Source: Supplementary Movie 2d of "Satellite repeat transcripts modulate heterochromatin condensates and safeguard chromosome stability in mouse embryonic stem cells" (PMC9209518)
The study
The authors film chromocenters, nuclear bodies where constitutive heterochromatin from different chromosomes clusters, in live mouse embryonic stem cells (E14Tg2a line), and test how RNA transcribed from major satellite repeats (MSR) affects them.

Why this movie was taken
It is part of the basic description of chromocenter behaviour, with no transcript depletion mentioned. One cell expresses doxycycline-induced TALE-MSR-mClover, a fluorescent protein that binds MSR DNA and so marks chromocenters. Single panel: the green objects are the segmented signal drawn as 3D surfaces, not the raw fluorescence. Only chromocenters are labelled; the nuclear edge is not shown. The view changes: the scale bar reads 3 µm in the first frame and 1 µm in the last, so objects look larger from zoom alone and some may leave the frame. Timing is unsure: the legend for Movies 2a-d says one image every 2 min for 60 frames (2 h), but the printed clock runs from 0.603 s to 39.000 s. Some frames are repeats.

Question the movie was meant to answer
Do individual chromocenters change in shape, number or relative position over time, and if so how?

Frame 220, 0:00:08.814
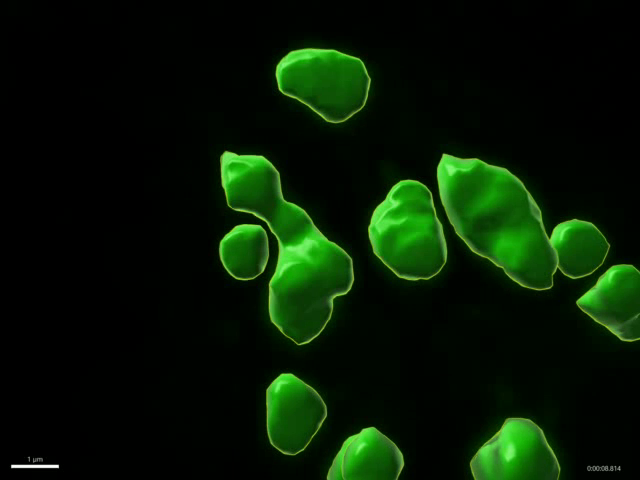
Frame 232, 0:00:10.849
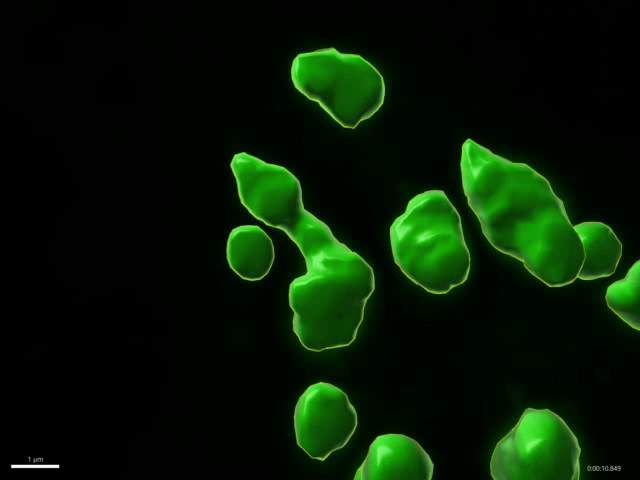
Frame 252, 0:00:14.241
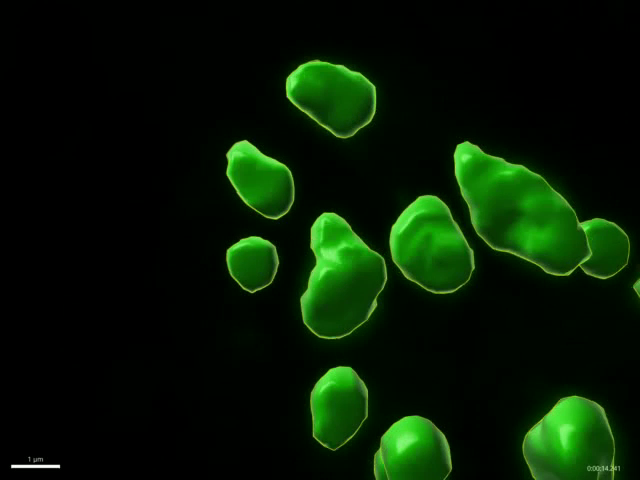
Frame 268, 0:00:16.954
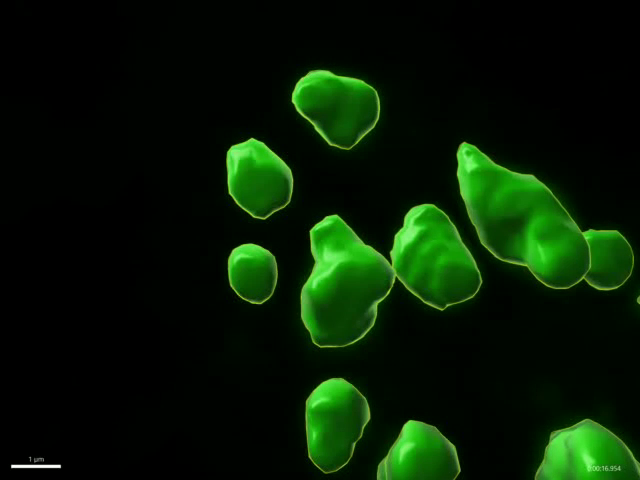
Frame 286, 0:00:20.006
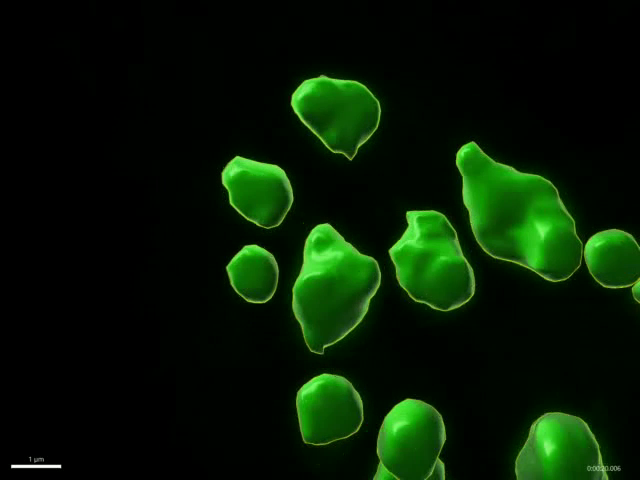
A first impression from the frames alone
The labelled set may pitch slowly as a rigid body, which could account for many apparent contacts and rearrangements. In three distant places the chromocenter that occludes its partner, and so is nearer the viewer, shifts toward the topmost body relative to the partner behind it. The bean rises relative to its round neighbour. The front member of the overlapping pair uncovers the rear one below it. The lower piece changes from clearly below the small body to about level with it. By eye, the topmost-to-small-body and topmost-to-middle-body distances stay within roughly a tenth. Parallax from nuclear tilt predicts this pattern, whereas independent chromatin diffusion does not. The notes invoke tilt repeatedly but never link the pairs. If confirmed, much of the relative motion in this movie is nuclear rotation and the true internal rearrangement is smaller.

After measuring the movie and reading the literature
Nuclear tilt may mimic some chromocenter movement
In one stem-cell nucleus the heterochromatin bodies appear to tilt together by roughly 20 to 30 degrees, which may account for about half of the late shifts left after flat movement and zoom are removed, but a splitting body and several others also move in ways tilt alone cannot produce.

The question is whether chromocenters in this nucleus truly rearrange, or whether the nucleus tips and bodies at different depths merely seem to slide past each other. The decisive test, 3D positions over time against a nuclear edge, cannot be run here. But the opening turn shows one frozen time point through 360 degrees, so starting depth can be recovered. A perspective fit to twelve landmarks has 1.9 px error, and the reader's front/back order is right in 3 of 3 pairs.

The described shift is clearly measured in only one of three pairs: the lower piece rises about 53 px relative to the small body behind it. The bean hardly moves relative to its round neighbour until about frame 282, and then only one late measurement is usable. The overlapping pair is cropped; its shift is seen by eye.

How much does one rotation explain? In frames 300-366 a pitch of 21-28 degrees with little yaw removes 56% of the variance left after in-plane motion and zoom, beating shuffled depths (P=0.02) and a flat deformation with as many parameters (17.7 versus 22.8 px). The same test on the known camera turn removes 90%. Within single time points the bodies show only zoom and pan, so the virtual camera is not responsible.

The counter-evidence is substantial. Across time blocks and body sets, 4 of 9 shuffle tests reach P<0.05, uncorrected; early blocks do not; a flat deformation does as well early and in parts of the middle. A simpler vertical regression reaches P<0.05 in 0 of 12 slope tests. Without the lower piece the late result falls to P=0.087. About 0.5 um rms per body remains, and pairs require different angles at different times. The upper daughter of the necked body moves about 90 px relative to the small body at nearly the lower lobe's depth, so its separation is not produced by tilt.

One further cell, Movie 2b, also favours a common rotation (63-73% removed, P=0.013), qualified because its camera stopped only around frame 229. That makes at most two cells, with no negative control. Nuclear rotation, cell rotation and front-against-back shear were not distinguished.

No mention of rotation or registration was found in the paper, but reviewer 2 objected that the original Videos 2a/2b show 'merely cell movements', and correcting nuclear rotation is established practice (PMC535927). The finding is a fair caution about an ordinary confound: tilt plausibly accounts for about half of the late residual motion in this cell, not most motion throughout.

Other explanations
1. Independent chromocenter movement only, about 0.3. For: 5 of 9 shuffle tests not significant, large residual, unequal pair time courses. Against: late depth dependence and similar behaviour in 2b.
2. Camera turning or perspective, about 0.03 in 2d. Same-clock drift is zoom and pan without depth dependence and perspective is in the model. It was real in early 2b.
3. Flat in-plane deformation as main cause, about 0.2. Affine beats or ties rigid early (7.9 v 8.0 px), in mid leave-one-out for 2 of 3 sets, and within the plateau (8.2 v 9.4), but loses late (22.8 v 17.7).
4. Coherent front-versus-back internal shear rather than nuclear rotation: first-order equivalent, not separable without a nuclear edge; about a quarter of the common-tilt probability.
5. Segmentation flicker or digitising error, under 0.05: turn fit ~2 px, plateau motion ~10 px, against shifts of 30-55 px.
These overlap and do not sum to one.

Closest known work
Nearest opened: PMC535927, which states that global translocation, rotation and deformation overlay true motion of nuclear particles and corrects them by rigid and affine registration. Same principle and remedy; it tracks beads and vimentin bodies, not chromocenters in ES cells. PMC9209518 peer review file (opened): same worry, qualitative, about earlier videos. PMC3973286 (opened passages): live major-satellite TALE in mouse ES cells; no rotation in passages read. PMC1488840 (opened): no match for rotation. Not opened: PMC9225503, PMC10022681 (abstracts), coherent nucleus-wide motion. Left as new: only an estimate of the tilt in this movie, with depth taken from its own turn. Six title/abstract searches, so absence elsewhere is weak evidence.

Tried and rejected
Camera parallax in 2d: rejected. Automatic tracks with 5-6 late bodies: low power, P 0.08-0.225; clipped or occluded bodies were then added by hand, a choice made after seeing the weaker result. Vertical-only regression: weaker, slope P<0.05 in 0 of 12. First 2b test from frame 200 (82-85% removed): camera still turning, discarded and redone from 230. Automatic segmentation of the cropped lower pair, lower-right body and late round neighbour was unreliable. Movie 3 unusable for depth. Pairwise angles ignore foreshortening and are indicative only.

